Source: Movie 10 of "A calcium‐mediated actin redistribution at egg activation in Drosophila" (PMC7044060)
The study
The authors dissect mature Drosophila oocytes from the ovary, activate them outside the body by changing the surrounding fluid, and use live imaging, drugs, genetics and local pressure to study calcium and the actin cytoskeleton.

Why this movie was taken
It tests a treatment other than the usual activation buffer. Distilled water is added to a mature egg chamber co-expressing two germline markers. Top panel: GCaMP3, a calcium indicator, brighter when calcium rises. Bottom panel: F-Tractin.tdTomato, a marker of filamentous actin. Both panels are greyscale and show the same egg chamber. Inverted Leica SP5 confocal; the matching figure uses 40 µm projections. The movie covers about 24 min in 41 frames, so roughly 35 s per frame; no clock or scale bar is visible in the frames.

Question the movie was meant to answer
When a mature oocyte is placed in distilled water, do the calcium and F-actin signals change, and if so where and when?

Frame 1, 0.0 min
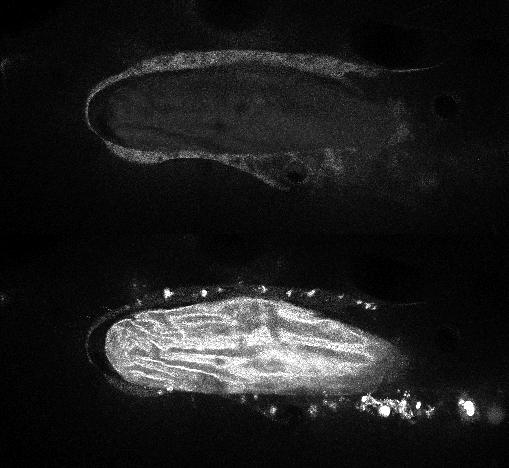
The mature Drosophila oocyte is a single large cell, enclosed by eggshell and the remains of the follicular epithelium, that waits in meiotic arrest until activation. In the fly, activation accompanies ovulation: the oocyte takes up fluid and swells, and a calcium wave usually spreads from the posterior pole. Other work links this rise to calcium entry through Trpm channels, and finds that cortical F-actin reorganises as it proceeds. Distilled water isolates part of that stimulus, since it is strongly hypo-osmotic but supplies essentially no calcium or other ions, so any calcium used would have to come from stores or from what remains around the oocyte.

Here the oocyte looks unactivated. GCaMP3 is low and nearly even through it, with no focus at either pole. The brighter envelope lies outside the oocyte, so in a germline reporter line it is probably autofluorescence of follicle cells or eggshell rather than oocyte calcium. F-Tractin marks a cortex thrown into long ridges, as expected of a dehydrated oocyte whose surface is folded, and a gap separates it from its coverings at the blunt end, probably the posterior. The bright puncta outside the oocyte are probably follicular or nurse-cell remnants.

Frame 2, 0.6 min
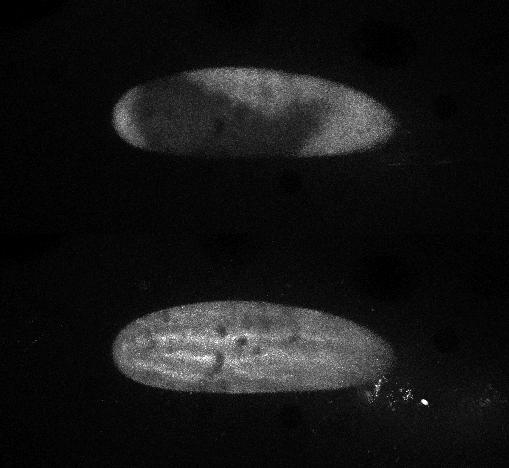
Within about 35 s of the first frame, the oocyte has begun a calcium rise and its surface has largely smoothed out. GCaMP3 is high at both poles and along one flank, with sharp edges against a still-low middle. This suggests several regenerative fronts rather than one posterior wave, though their starting points fall between frames. Osmotic water entry probably tenses the membrane and opens mechanosensitive channels at several places. Since the water supplies almost no calcium, residual perivitelline calcium or internal stores probably contribute.

The long F-Tractin ridges have mostly flattened, and the few broad bands that remain lie mainly in the middle that calcium has not yet reached. Where calcium is already high, the cortex is smoother and F-Tractin dimmer, although that region was at least as ridged before. Flattening and calcium may therefore share a trigger, such as local swelling, or calcium may loosen the cortex. The outline is a smooth oval, no longer or wider than before, so the oocyte has filled out its folds rather than visibly enlarged.

The outer envelope signal has vanished, so it probably came from follicle cells, perhaps burst by the water, rather than eggshell.

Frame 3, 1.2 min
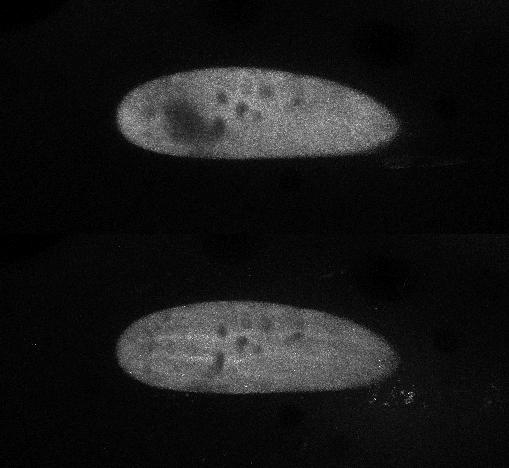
The calcium fronts have merged and almost filled the oocyte, leaving one low-GCaMP3 patch nearer the blunt, probably posterior, end. The flank and pointed-end fronts crossed most of the middle, while the blunt-end front advanced much less, so this is not mainly a posterior wave. Invading calcium stays about as bright as at the origins, which favours regenerative release or entry over diffusion from the poles. Regions that rose first remain high, so calcium is holding a plateau, with no clearance yet.

Several small dark spots, and the notch beside the patch, match dark features in F-Tractin. They are probably structures that exclude both reporters or block light, such as yolk or overlying debris, rather than calcium-poor spots.

The cortex goes on smoothing in the same order as calcium arrives. The middle, ridged in the previous frame, has flattened as calcium entered it, and the clearest remaining F-Tractin bands run through the low-calcium patch and just past its edge. This is a loss of ridges tracking the calcium rise, not yet a wave of actin assembly. With two frames the order cannot show whether calcium relaxes the cortex or whether unfolding and calcium both follow local swelling. The oocyte barely changes size.

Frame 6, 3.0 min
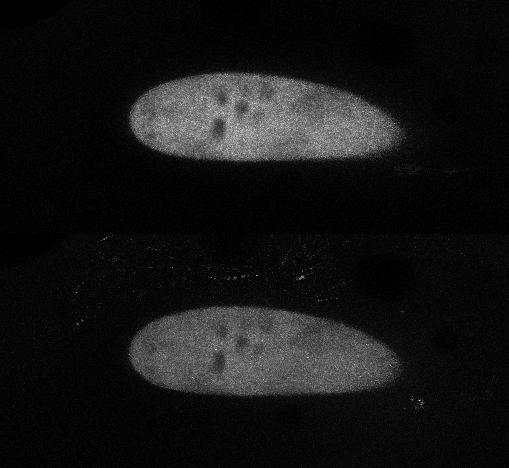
The calcium rise has become global and is now holding. The last low patch near the blunt end filled within one frame, by 1.8 min, and GCaMP3 then stays high throughout the oocyte to 3.0 min, with no clearing front. Because the water brings almost no calcium, release from stores or residual calcium probably sustains this plateau against slow clearance; a near-saturated indicator could hide a modest decline. The notch beside the former patch remains dark in both channels, which supports a structure excluding the reporters rather than a calcium-poor site. A faint dim area on the flank toward the pointed end is also shared, so it does not signal local calcium clearance.

The last clear F-Tractin bands faded from the former patch at about the time calcium filled it, leaving at most a trace there and a diffuse signal about half as bright as at the start, without a bright cortex. The surface has probably finished unfolding, perhaps with cortical actin dispersing. The outline has begun to shorten and narrow by about 3%, mostly at the blunt end. The cell may be rounding up in depth as its folds open, but a focus change or tilt would look the same, so this is not evidence of water loss.

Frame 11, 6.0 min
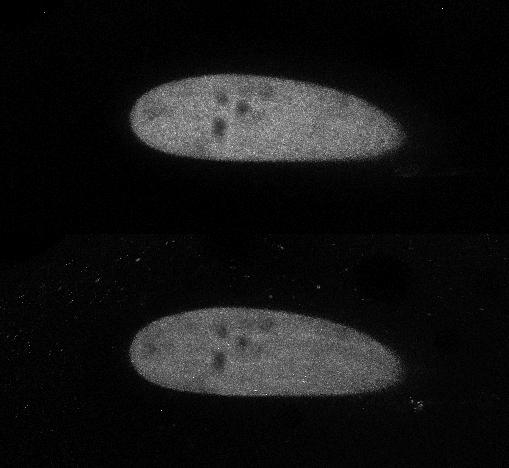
The oocyte is holding its calcium plateau while its actin cortex begins to recover. GCaMP3 stays level from pole to pole for another 3 min, with no clearing front from any of the sites that rose first. After activation in buffer, calcium normally returns toward baseline over many minutes, so recovery could still come. With almost no calcium in the bath, continued leak from stores or weak pumping back into them probably keeps it high.

F-Tractin reaches its lowest level near 3.6 min, then regains about 7% by 6.0 min, with very faint lengthwise bands starting to return. GCaMP3 does not brighten with it, so a shared focus change is unlikely; filaments are probably starting to reassemble, or recruit the marker, while calcium is still high.

The outline shortens to about 5% below its earlier length by 4.2–4.8 min and then re-expands, regaining about half of the loss by 6.0 min. Small dark spots keep their places while the blunt end moves past them, so they are probably debris or structures outside the cell. Rounding in depth followed by renewed water uptake would explain the outline, though focus or tilt may contribute. The oocyte shows no visible leakage of its reporters.

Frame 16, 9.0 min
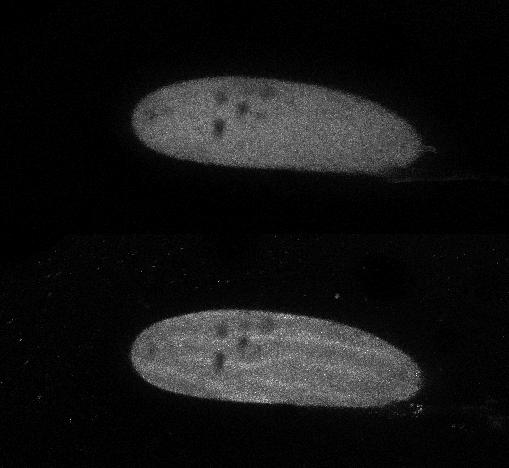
The oocyte is entering calcium recovery while the F-actin rise that began during the plateau continues. GCaMP3 starts to fall from about 7 min and is about 20% down by 9.0 min, gradually and almost evenly, without a clearing front. This is consistent with pumps throughout the cell removing calcium, though bleaching or dilution by water could add to the dimming.

F-Tractin brightens by about another tenth. Lengthwise bands become distinct by about 7 min and sharpen by 9.0 min, roughly along the lines of the ridges that flattened in the first two minutes. The cortex is therefore probably assembling filaments, or recruiting the marker, on a pattern left by its former folds; full refolding is less likely, since the outline stays smooth. The opposite trends argue against a shared focus change. In buffer-activated eggs, an F-actin wave follows the calcium wave. Here the ends brighten slightly before the middle, but the pointed end also thickens, so this is not clear evidence of a wave.

The oocyte lengthens by about 8%, passing its original length, as its pointed end advances and fills out; water uptake probably continues, although tilt may contribute. Fine projections near that end, probably eggshell appendages, support its being anterior.

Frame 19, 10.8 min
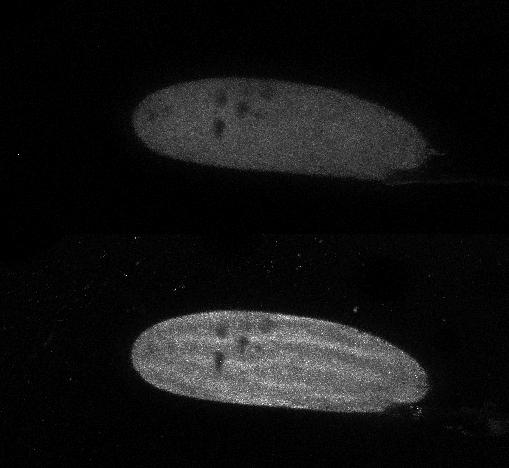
The oocyte is clearing calcium faster while its F-actin continues to build. GCaMP3 loses about a third of its brightness in under 2 min, falling from pole to pole with no sharp clearing front. There is only a slight order: cortex that rose first, especially toward the pointed end, reaches its halfway point about 0.6 min before the patch near the blunt end that filled last. Bleaching should have dimmed the long plateau steadily, and the slight growth is too small for dilution to explain this drop, so both now look minor. Pumps in the plasma membrane and stores are probably outpacing a weakening release. Leakage of soluble GCaMP3 is not excluded, although no signal gathers outside.

F-Tractin brightens along the whole oocyte, and its lengthwise bands sharpen in place rather than spreading from a pole, supporting global cortical assembly or marker recruitment over a travelling wave. Because this rise began while calcium was still on its plateau, falling calcium is unlikely to be what started it, though it could still favour further assembly.

The oocyte lengthens by only another 1–2%, at its pointed end, so water uptake is slowing. An indentation deepens on its flank, beside the probable appendages, perhaps where eggshell or attached remnants restrain the swelling cell.

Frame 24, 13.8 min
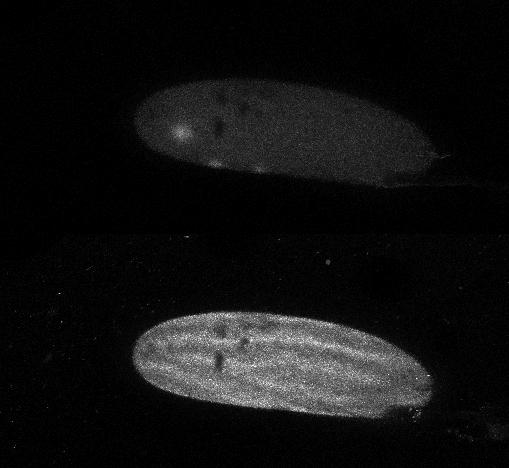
The oocyte is still clearing calcium globally, but it now also makes local calcium rises that do not spread. GCaMP3 keeps falling almost evenly from pole to pole. By 13.2 min, two foci appear against the low background, one near the blunt end and one on the flank, and by 13.8 min a third has appeared on the same flank. The first two stay in place with little growth. F-Tractin shows no matching spots, which argues against a shared focus change or drifting debris.

The two flank foci lie at the cell edge, so these are probably cortical sites of store release or local membrane leak as the cell remains under osmotic tension. Unlike the first fronts, they fail to recruit their surroundings, perhaps because stores are depleted, release is refractory, or pumps now dominate.

F-actin has largely levelled off: its lengthwise bands persist, with little overall brightening. The oocyte mostly shifts slightly rather than lengthening, so swelling has probably slowed.

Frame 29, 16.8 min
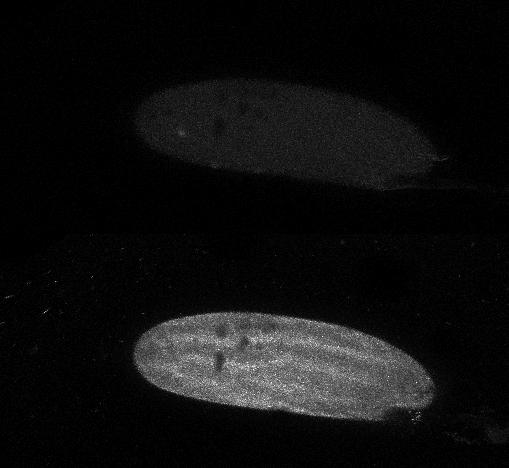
The oocyte is shutting down its local calcium sources, and its bulk calcium has reached a low, steady level. All three GCaMP3 foci remain clear to about 15.0 min, then fade in place in an order that need not follow how long they have been on: the flank focus that appeared first is essentially gone by 16.2 min, the later one beside it is barely detectable by 16.8 min, and the blunt-end focus contracts to a faint point. Simple diffusion from a finished burst would broaden a focus, so shrinking around a fixed centre suggests a weakening source losing to pumps and buffers. Lasting minutes, these were probably sustained leaks rather than brief sparks. Large membrane wounds typically gather an actin ring, and none is visible here, which favours store release or a small leak. The global GCaMP3 signal finishes falling by about 15.6 min and is then flat, so pumps have come into balance with remaining leak while the foci are still closing.

F-actin has passed its maximum. F-Tractin dims by about 8% and its lengthwise bands lose contrast, with no wave, perhaps reflecting filament turnover, although bleaching or slight focus drift could contribute. The oocyte barely changes size, so swelling has nearly stopped.

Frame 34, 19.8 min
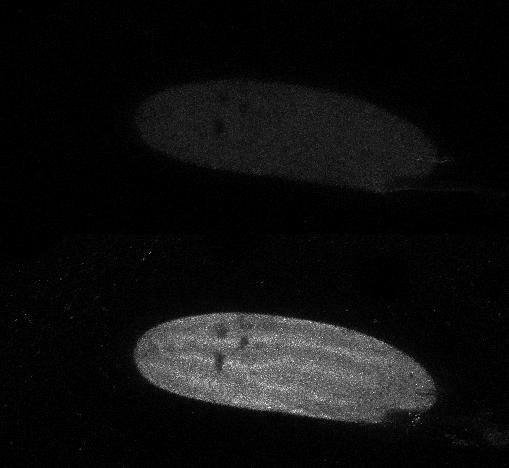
The oocyte's last local calcium source fades below detection, and the cell holds a low, uniform calcium state. The blunt-end GCaMP3 focus is still visible at 17.4 and 18.0 min, can be traced at the edge of detection to about 19.2 min, and is indistinct by 19.8 min. It fades in place without broadening or setting off its surroundings, and no new focus appears, which again suggests a weakening store release or a small leak that is closing. The bulk signal no longer falls, so pumps balance the remaining release and leak. It sits slightly below its level before the water was added, but bleaching, dilution or loss of the outer coverings could account for that, so the indicator alone cannot show whether calcium is back exactly at its starting level.

F-actin outlasts the calcium rise. F-Tractin stays well above its level during the calcium plateau, so this actin state does not need continuing high calcium. Its lengthwise bands lose a little more contrast in place, without a wave, probably through slow filament turnover or redistribution rather than wholesale disassembly. The oocyte keeps its size and smooth outline, so net water uptake has essentially stopped.

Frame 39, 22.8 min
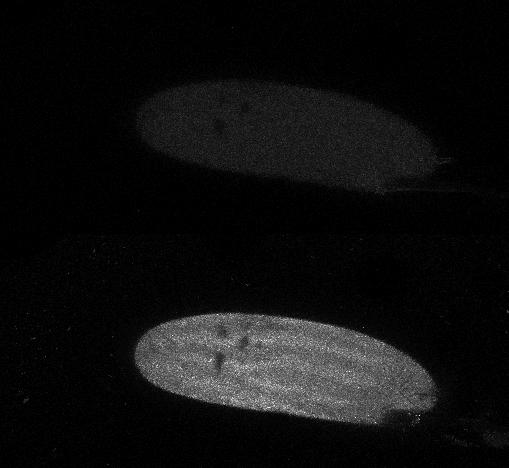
The oocyte stays in its settled post-transient state, with low calcium, persistent F-actin and a stable volume. GCaMP3 is low and even from pole to pole, unchanged since 19.8 min, and no focus returns or new front starts. The oocyte has therefore made one global calcium rise, followed by a few local ones that failed to spread. Mammalian eggs, by contrast, fire repeated calcium oscillations after fertilisation. With almost no calcium in the bath, partly emptied stores could prevent a second rise, but release channels that remain refractory, or the loss of the initial swelling stimulus, would look the same.

F-Tractin keeps its broad lengthwise bands in the same places and almost the same overall brightness, but the bands stand out a little less from the cortex between them. Bleaching would dim both alike, so filaments are probably redistributing slowly between bands and gaps, although slight defocus could also blur them. The smooth outline holds, so water entry is probably balanced by the resistance of the eggshell and cortex, or by a reduced osmotic gradient.

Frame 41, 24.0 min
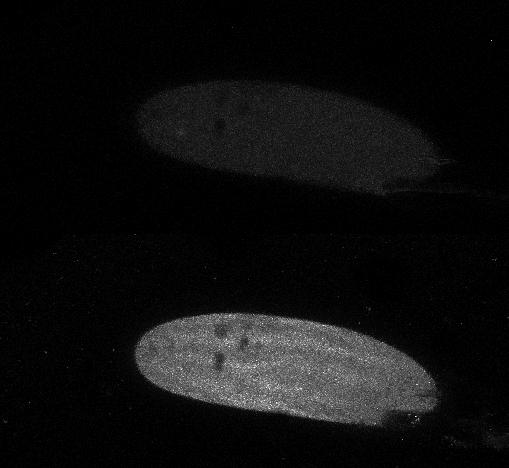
The oocyte otherwise stays at low, even calcium, but a weak local rise has restarted near its blunt end. A small GCaMP3 focus is detectable there at 23.4 min and clearer at 24.0 min, and it sits exactly where the earlier blunt-end focus was. F-Tractin shows no clear matching spot, so shared debris or a focus shift is unlikely. Its return to the same place suggests a fixed site, such as a release-prone store or a small membrane leak, that went quiet for several minutes and can open again; with only two frames, how far it will grow is unknown. The surroundings do not respond, consistent with depleted stores, refractory release or dominant pumps.

F-actin holds nearly steady, its lengthwise bands in the same places, and the oocyte keeps its size. Distilled water thus raised calcium globally from several sites; the F-Tractin ridges flattened in step with that rise, and the F-actin signal later recovered along much of the oocyte without a clear wave. Whether the egg fully activated cannot be judged here.

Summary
The mature Drosophila oocyte waits in meiotic arrest; at ovulation, swelling and a calcium rise help activate it. Here distilled water supplied the swelling stimulus with almost no calcium. At 0.0 min the oocyte had low calcium and a ridged, F-Tractin-rich cortex. By 0.6 min calcium was high at both poles and along one flank, and the cortex had smoothed most where calcium had risen. The fronts merged, filled the cell by 1.8 min and held a plateau to about 7 min, probably fed by stores or residual calcium. The last clear ridges went as calcium arrived, and F-Tractin fell to about half its starting level by 3.6 min. It then rose from about 5 min, before calcium fell, and formed lengthwise bands near the lines of the former ridges, peaking at about 13 min. Calcium fell almost evenly from about 7 min, halfway by about 10 min, and was flat from about 15.6 min. The outline shortened by about 5% by 4.2–4.8 min, then lengthened to about 7% beyond its original length by 11 min, probably through water uptake, with focus or tilt possible contributors. Three local calcium foci appeared by 13.8 min and faded without spreading, the last by about 19.8 min. One restarted at the same site at 23.4–24.0 min.

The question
Both signals change. GCaMP3 rises from both poles and a flank (0.6–1.2 min), is global by 1.8 min and falls from about 7 min, marginally later where it arrived last. F-Tractin ridges flatten in the order calcium arrives (0.6–1.8 min); the overall signal then recovers throughout the oocyte from about 5 min without a clear wave. The movie answers clearly for calcium and partly for F-actin: unfolding or a focus shift could explain some of the early loss, and projections cannot separate cortical from deeper filaments. Onset falls between the first two frames, so the true starting sites are missed. Its several starting points and 24 min duration match the study's distilled-water movie; the buffer movie shows a single posterior wave. This is one egg without an untreated control, and full activation is not shown.

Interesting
1. Calcium starts at several sites rather than one posterior pole, and ridges flatten where calcium has risen. In the buffer-activated egg, ridges also smooth ahead of the calcium front, so swelling may drive the flattening independently. Confidence is high for multiple fronts, moderate for the shared order, low for the mechanism. Test: faster imaging in graded osmolarity, with calcium chelation, Trpm loss or IP3-receptor inhibition.

2. Late foci stay local, and the blunt-end one restarts at its original site after minutes of silence. The buffer-activated egg also keeps small bright spots near the posterior after its calcium clears, so late local signals are not unique to water. A fixed release site or a small membrane leak could reopen while the cell is refractory. Confidence is high for the foci, moderate to high for reactivation, low for the mechanism. Test: longer imaging with a membrane-impermeant dye and a store-calcium sensor.

3. F-actin starts to rise while calcium is still on its plateau, continues as calcium falls and stays up afterwards. Falling calcium is therefore unlikely to be the trigger, unless a saturated indicator hid an earlier decline; a delayed response to the rise, or swelling, fits better. Confidence is moderate for the timing and for bands following former ridges, low for causation. Test: prolong or block the calcium rise, inhibit actin assembly, and stain fixed eggs with phalloidin.

